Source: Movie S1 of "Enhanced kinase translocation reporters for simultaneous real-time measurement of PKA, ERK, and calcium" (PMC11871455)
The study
The authors engineer kinase translocation reporters, fluorescent proteins fused to a kinase sensor domain carrying nuclear import and export signals, and test them in living cells. By design, kinase activity is read from how the fluorescence is shared between cytoplasm and nucleus (C/N ratio, intended to be higher when the kinase is more active).

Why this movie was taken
To follow one PKA reporter minute by minute during drug treatment. HEK293 cells stably express ePKA-KTR1.2/tdTomato (red, the only channel shown) and an ER-localised mTagBFP2 marker (not shown). Forskolin (Fsk, 3 µM), which activates adenylate cyclase and so PKA, is added at 3 min; the PKA inhibitor H89 (50 µM) is added at 23 min. Single panel, live widefield imaging, 20x objective, 37 °C, one image per minute; the printed clock runs from 00:00:00 to 00:59:00 (h:min:s). Drug labels appear top left. No scale bar is visible in the first and last frames.

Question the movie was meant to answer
How is the reporter distributed within the cells, and does that distribution change, and how fast, around each drug addition?

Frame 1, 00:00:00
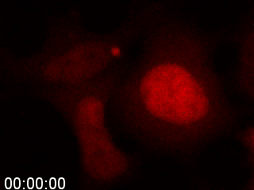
These HEK293 cells carry a PKA sensor that shuttles between nucleus and cytoplasm: ePKA-KTR1.2 fused to tdTomato, with its location set by the balance of nuclear import and export. In resting cells, little cAMP is expected, so PKA's regulatory subunits hold its catalytic subunits inactive. When adenylate cyclase makes cAMP, the catalytic subunits are freed and phosphorylate the sensor; in KTR designs this weakens the import signal and favours export, so reporter moves out through the nuclear pores. Forskolin at 3 min will test that outward step, and H89 at 23 min will test whether blocking PKA, while phosphatases remain active, lets the reporter return.

Before either drug, import is winning in every cell that can be read. In the best-labelled cell the large oval nucleus is about four times brighter than its faint cytoplasm, a low C/N ratio consistent with low basal PKA activity. The neighbours are much dimmer, probably because they express less reporter, and their enrichment is weaker: the upper cell has a bounded oval nucleus nearly twice as bright as its cytoplasm, with darker spots that are probably nucleoli. Another cell shows an elongated, two-lobed signal that could be one misshapen nucleus or two adjacent ones. A single frame shows only the steady distribution, not the shuttling beneath it, and total brightness reports expression rather than kinase activity.

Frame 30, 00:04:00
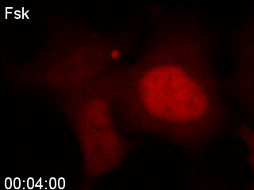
The sensor is starting to leave the nucleus within about a minute of forskolin. Over the first three minutes the distribution held steady, so import and export were balanced and imaging alone did not move the reporter. By 4 min the best-labelled nucleus has lost about 8% of its signal while its surrounding cytoplasm is a little brighter, especially toward the neighbouring cells. The dim upper cell's nucleus has lost slightly more, about 13%, but is still clearly brighter than its cytoplasm. Opposite changes in the two compartments fit redistribution better than bleaching.

Probably cAMP has already risen and freed PKA catalytic subunits, and the newly phosphorylated sensor is favouring export. The reporter is still several times more concentrated in the bright cell's nucleus than in its cytoplasm, as expected if transport through the pores lags behind kinase activation. Cell outlines also shift at this step, so a small focus or shape change could contribute; later frames must show whether the trend continues. The two-lobed signal now has a clearer crease between its lobes, but whether it is one nucleus or two stays unresolved.

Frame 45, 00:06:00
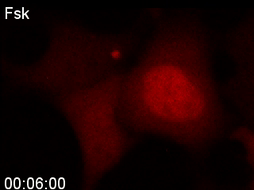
Export of the sensor is now clearly outpacing import, within three minutes of forskolin, so the small shift at 4 min was the start of a sustained response and not just a focus or shape change. In the best-labelled cell, the nucleus has dimmed further at each minute and its edge has softened, while the cytoplasm has brightened enough to show much of the cell body. Cytoplasmic gain alongside nuclear loss fits phosphorylated sensor leaving through the pores and not being reimported efficiently.

The dimmer cells are closer to an even distribution. The upper cell's nucleus can no longer be told from its cytoplasm, and the two-lobed signal has melted into a cytoplasm that now fills out the cell. Both lobes losing contrast together supports their being nuclear, though still not one nucleus or two. The bright cell may lag because it has more sensor to phosphorylate and export, but it also started with stronger nuclear enrichment.

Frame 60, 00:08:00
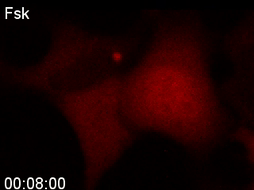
Export has carried the best-labelled cell most of the way toward an even distribution five minutes after forskolin. Its nucleus still stood out at 7 min, though dimmer and softer-edged. By 8 min it has lost a little over a quarter of its starting signal, its boundary is almost lost and the surrounding cytoplasm has brightened again, so sensor is still changing compartment. The cell centre remains about twice as bright as the outer cytoplasm; part of that glow is probably sensor still in the nucleus, but in widefield the thicker cell centre would also look brighter.

The dim upper cell has gone past equality: a darker oval, faint at 7 min and clear at 8, now sits inside brighter cytoplasm about where its nucleus had been. This is probably the nucleus depleted of sensor, a C/N ratio above one, which passive equilibration alone would not produce. It fits sustained PKA phosphorylation, with active export exceeding weakened import. The formerly two-lobed cell stays nearly uniform, with no clear nuclear void. The cells thus follow the same direction from different starting ratios, and perhaps at different rates.

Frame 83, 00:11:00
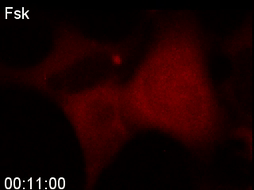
Export keeps outrunning import eight minutes after forskolin, so PKA activity is probably still high and the sensor has not reached its new steady state. The best-labelled cell loses its central glow by about 10 min as its outer cytoplasm brightens, leaving sensor nearly even across the cell body. By 11 min, one side of the cytoplasm is slightly brighter than the centre. Since the cell is probably thickest over its nucleus, an even widefield signal may already mean that the nucleus holds less sensor per volume than the cytoplasm.

The upper cell's nuclear void has deepened and gained a sharper edge, supporting net export past equality. The formerly two-lobed cell now follows: a faint dark patch becomes a rounded void by 11 min, probably a nucleus. Only one void is clear, so the nuclear count remains open. The cells therefore cross equality at different times, which could reflect differences in starting ratio, sensor level or cAMP response.

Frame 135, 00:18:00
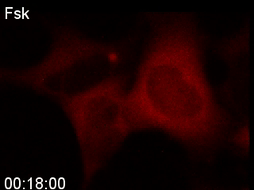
Export has now carried the best-labelled cell past equality, so all three cells that can be followed have reversed their distribution under forskolin. Its nucleus emerges as a faint dark oval at 12 min, is clear by 14-15 min, and by 18 min is sharply outlined by brighter perinuclear cytoplasm. This is where reporter was concentrated at the start, and neither bleaching nor a focus change would readily reverse that contrast. The change slows after about 15 min, suggesting transport is nearing a new balance.

The nucleus still has appreciable signal, from remaining sensor and probably out-of-focus cytoplasm above and below it. The upper cell's void changes little, so it has probably already plateaued. In the formerly two-lobed cell, a darker patch lies within a broader dim area, leaving the nuclear count open. No cell shows reporter returning, so PKA phosphorylation probably still outweighs phosphatases 15 min after forskolin, without visible adaptation.

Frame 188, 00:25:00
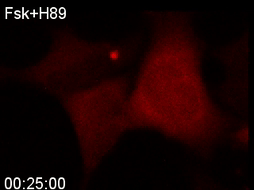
The sensor begins re-entering the nucleus within one to two minutes of H89, so its export depended on continuing kinase activity. From 18 to 23 min the bright cell's nuclear void deepened only slightly, supporting a plateau at which import and export nearly balanced. By 24 min all three nuclei are brighter and by 25 min brighter again: the bright cell's perinuclear cytoplasm no longer stands out, leaving only a trace of the boundary, and the upper cell's void has partly filled. The formerly two-lobed cell developed two dark areas by 22-23 min, matching its two original lobes; they are now only faint.

Forskolin is still present, so cAMP is probably still high and the catalytic subunits still released. H89 competes with ATP at their active site, letting phosphatases strip the sensor and restore import. At 50 µM it also inhibits other kinases, so reversal alone does not prove PKA specificity. A bright spot sharpened and doubled in brightness between 23 and 24 min, suggesting a focus shift that may enlarge that first step; the further gain from 24 to 25 min, with focus steady, fits re-entry.

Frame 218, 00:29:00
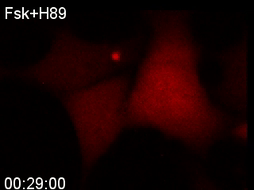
Import is now outpacing export six minutes after H89, carrying the sensor back through an even distribution and beginning to refill the nucleus past equality. The best-labelled cell loses the last trace of its nuclear void and looks nearly uniform at 27 min, then gains a diffuse central glow that strengthens through 29 min where the void had been. This roughly reverses its passage through equality under forskolin, and the continuing gain makes a focus shift at 24 min an insufficient explanation.

The neighbours keep pace: the upper cell's void fills by about 28 min and its nuclear region is slightly brighter than its cytoplasm at 29 min, and the formerly two-lobed cell is close to uniform. Phosphatases are probably now removing phosphate faster than residual kinase activity adds it, restoring import. No nucleus has regained its sharp starting edge, so recovery is incomplete. The bright cell's margins have also begun to draw in since H89, opening gaps beside it; any thickening that goes with this could add to its central glow.

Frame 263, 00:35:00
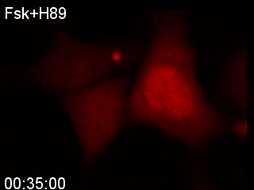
Net import has now taken the best-labelled cell well past equality, so 12 min after H89 its nucleus again holds sensor at a higher concentration than its cytoplasm. The diffuse glow gains an edge at about 31 min and becomes a clearly bounded oval by 33-35 min, where the void had been, while the surrounding cytoplasm dims. A boundary at the nuclear envelope, with opposite changes on either side, supports nuclear accumulation and makes cell thickening an inadequate explanation for the central glow.

Residual kinase activity is probably now low enough, despite forskolin, for phosphatases to keep much of the sensor import-competent. The cytoplasm is still brighter than at the start, so recovery remains partial. The upper and formerly two-lobed cells refill in step with it: since about 28 min each has brightened over its nuclear area and dimmed outside it, leaving the nuclear region roughly one and a half times as bright as the cytoplasm. Their low signal and weaker enrichment make the edges hard to see. All three nuclei made half of their gain within 4-5 min of H89, so re-entry speed differs little between them.

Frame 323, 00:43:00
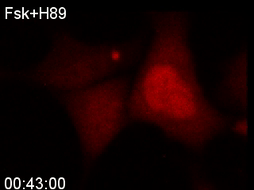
Net import is slowing to a stop 20 min after H89, as the sensor in the best-labelled cell approaches a new import-export balance. Its nucleus brightens modestly and its envelope boundary sharpens until about 39-40 min, while the cytoplasm dims; after that the contrast changes little from minute to minute. Bleaching could contribute to the cytoplasmic dimming, but would not by itself sharpen the nuclear boundary. The slowdown is expected as the pool of cytoplasmic sensor left to import shrinks, and some residual phosphorylation may also keep part of it exported. The nucleus is about two and a half times as bright as the cytoplasm at 40 min, against about four times before forskolin. It dips by only a few per cent by 43 min, so H89's block is largely holding with forskolin still present.

This nucleus is more clearly indented, with a broad and a smaller lobe; a shallow notch on the same side was already visible before forskolin and in the void. Its outline is about a quarter smaller than at the start, which could help concentrate the sensor. The upper and formerly two-lobed nuclei have also kept filling. The upper cell shows a faint oval with dark, nucleolus-like spots where its void had been, nearly twice as bright as its cytoplasm, close to its starting ratio.

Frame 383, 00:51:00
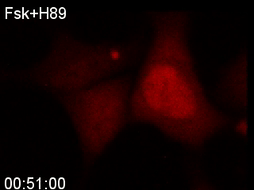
The best-labelled cell's nucleus has stopped gaining sensor and is slowly losing its excess 28 min after H89. It stays clearly enriched and sharply bounded, but it has dimmed by about 11% since 40 min while its cytoplasm holds steady, so its nuclear-to-cytoplasmic ratio has slipped from about 2.5 to 2.1. Signal over the whole field fell by only about 7% in that time, and bleaching alone should dim both compartments together. A little renewed export under continuing forskolin would explain this, but a change in cell thickness or focus could contribute. The cytoplasm also remains brighter than before forskolin, perhaps because residual phosphorylation keeps a fraction of the sensor exported.

A faint darker area persists inside the nucleus between its lobes, possibly a nucleolus that excludes sensor or a fold in the envelope. The upper and formerly two-lobed nuclei dim in proportion to their cytoplasm, so their enrichment, nearly twofold, is holding; this fits bleaching with import and export balanced. H89's block is therefore not failing in general.

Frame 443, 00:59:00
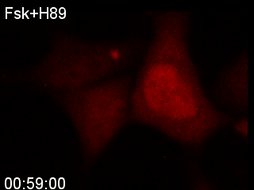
The best-labelled nucleus stays enriched and sharply bounded to the end, 36 min after H89, but its slow decline continues. Since the 40 min peak its nuclear-to-cytoplasmic ratio has fallen steadily from about 2.5 to 2.0: the nucleus has lost nearly a fifth of its signal, the cytoplasm almost none, and the whole field only about a tenth. Bleaching alone does not account for that. The neighbours' ratios stay flat, near 1.8-1.9, so import and export remain balanced there and H89's block is holding. The bright cell may be regaining a little export under forskolin, although thickness or focus changes confined to it are not excluded.

In this cell, export was visible within about a minute of forskolin and slowed about 12 min after addition; re-entry was visible within 1-2 min of H89 and stopped after about 17 min. Each direction took about 5 min to run half its course. These times combine drug action, phosphorylation or dephosphorylation and pore transport, so they are not PKA's own kinetics.

Reversal past equality occurred in all three cells. Relative to the start it is incomplete in the bright cell, whose cytoplasm remains brighter than before forskolin, and much closer to complete in the two dimmer ones.

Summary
These HEK293 cells carry ePKA-KTR1.2/tdTomato, whose location reflects competing nuclear import and export. In KTR designs, PKA phosphorylation weakens import and favours export, and phosphatases reverse this; in a related PKA reporter, mutating the phosphate acceptors abolished the response (PMC7283302). From 0 to 3 min import dominated: the best-labelled nucleus was about four times as bright as its cytoplasm and the dimmer nuclei nearly twice. Forskolin, which raises cAMP and so frees PKA catalytic subunits, was followed by visible export at about 4 min. The best-labelled cell was nearly even at about 10 min, had a clear nuclear void by 14-15 min and was near a plateau from 18 to 23 min. The upper cell passed equality earlier, at 6-7 min.

After H89 at 23 min, sensor began re-entering all three nuclei by 24-25 min although forskolin remained. They passed equality together at about 27-28 min. The best-labelled cell regained a bounded bright nucleus by 33-35 min and peaked at about 40 min, then slowly lost part of its excess to 59 min. The two dimmer nuclei refilled at the same pace and held close to their starting ratios.

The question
The movie answers the question for three cells, most clearly for the best-labelled one. There the sensor was concentrated in the nucleus at 0 min, began leaving within about 1 min of forskolin (4 min), was nearly even by about 10 min and depleted from the nucleus by 14-18 min. It began returning within 1-2 min of H89, was enriched in the nucleus again by 33-35 min, and reached a nuclear-to-cytoplasmic ratio of about 2.5 at 40 min, against about 4 at the start, falling to 2.0 at 59 min. Each direction took about 5 min to run half its course. In a sister recording, nuclear voids lasted to 42 min under forskolin (with EGF added at 23 min) until H89 arrived, so loss of the forskolin response over time is an unlikely cause of the reversal. One-minute sampling, widefield blur, bleaching (about 28% of signal over the hour), a focus shift at 24 min, few cells and no vehicle control limit exact rates. H89 also inhibits other kinases, including in cells without PKA (PMC6391403), so PKA specificity is not proven here.

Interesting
1. Recovery is partial in the best-labelled cell, and its nuclear excess slips again after about 40 min, while the neighbours hold steady. Residual phosphorylation under continuing forskolin could explain both: with another PKA reporter, leftover forskolin and IBMX left H89 inhibition incomplete (PMC7283302), and in a sister recording of this reporter many cells had only returned to about even some 50 min after H89. I am confident of the decline, but not of its cause, since thickness or focus could contribute. Forskolin washout, a second PKA inhibitor and a phosphosite-mutant sensor, quantified by confocal C/N ratio across many cells, would separate these.

2. The best-labelled cell draws in its margins after H89, mostly between 23 and 40 min, and gaps open beside it; its nucleus ends about a quarter smaller in outline than before forskolin. H89 may remove a PKA effect on adhesion or spreading; its reported reduction of myosin light-chain phosphorylation (PMC6391403) would by itself predict relaxation. I am moderately sure of the retraction, but redistribution and focus also change which edges are visible. A membrane dye, a nuclear marker and single-drug or vehicle controls would test it.

3. In another sister recording the same reporter partly left the nuclei during 20 min of EGF, before any forskolin. EGF also raised a related PKA reporter's signal in HeLa cells (PMC7283302). Real PKA activation, phosphorylation by another kinase or drift over time could explain it, so my confidence in a cause is low. EGF with a PKA-specific peptide inhibitor, beside an untreated time course, would tell.

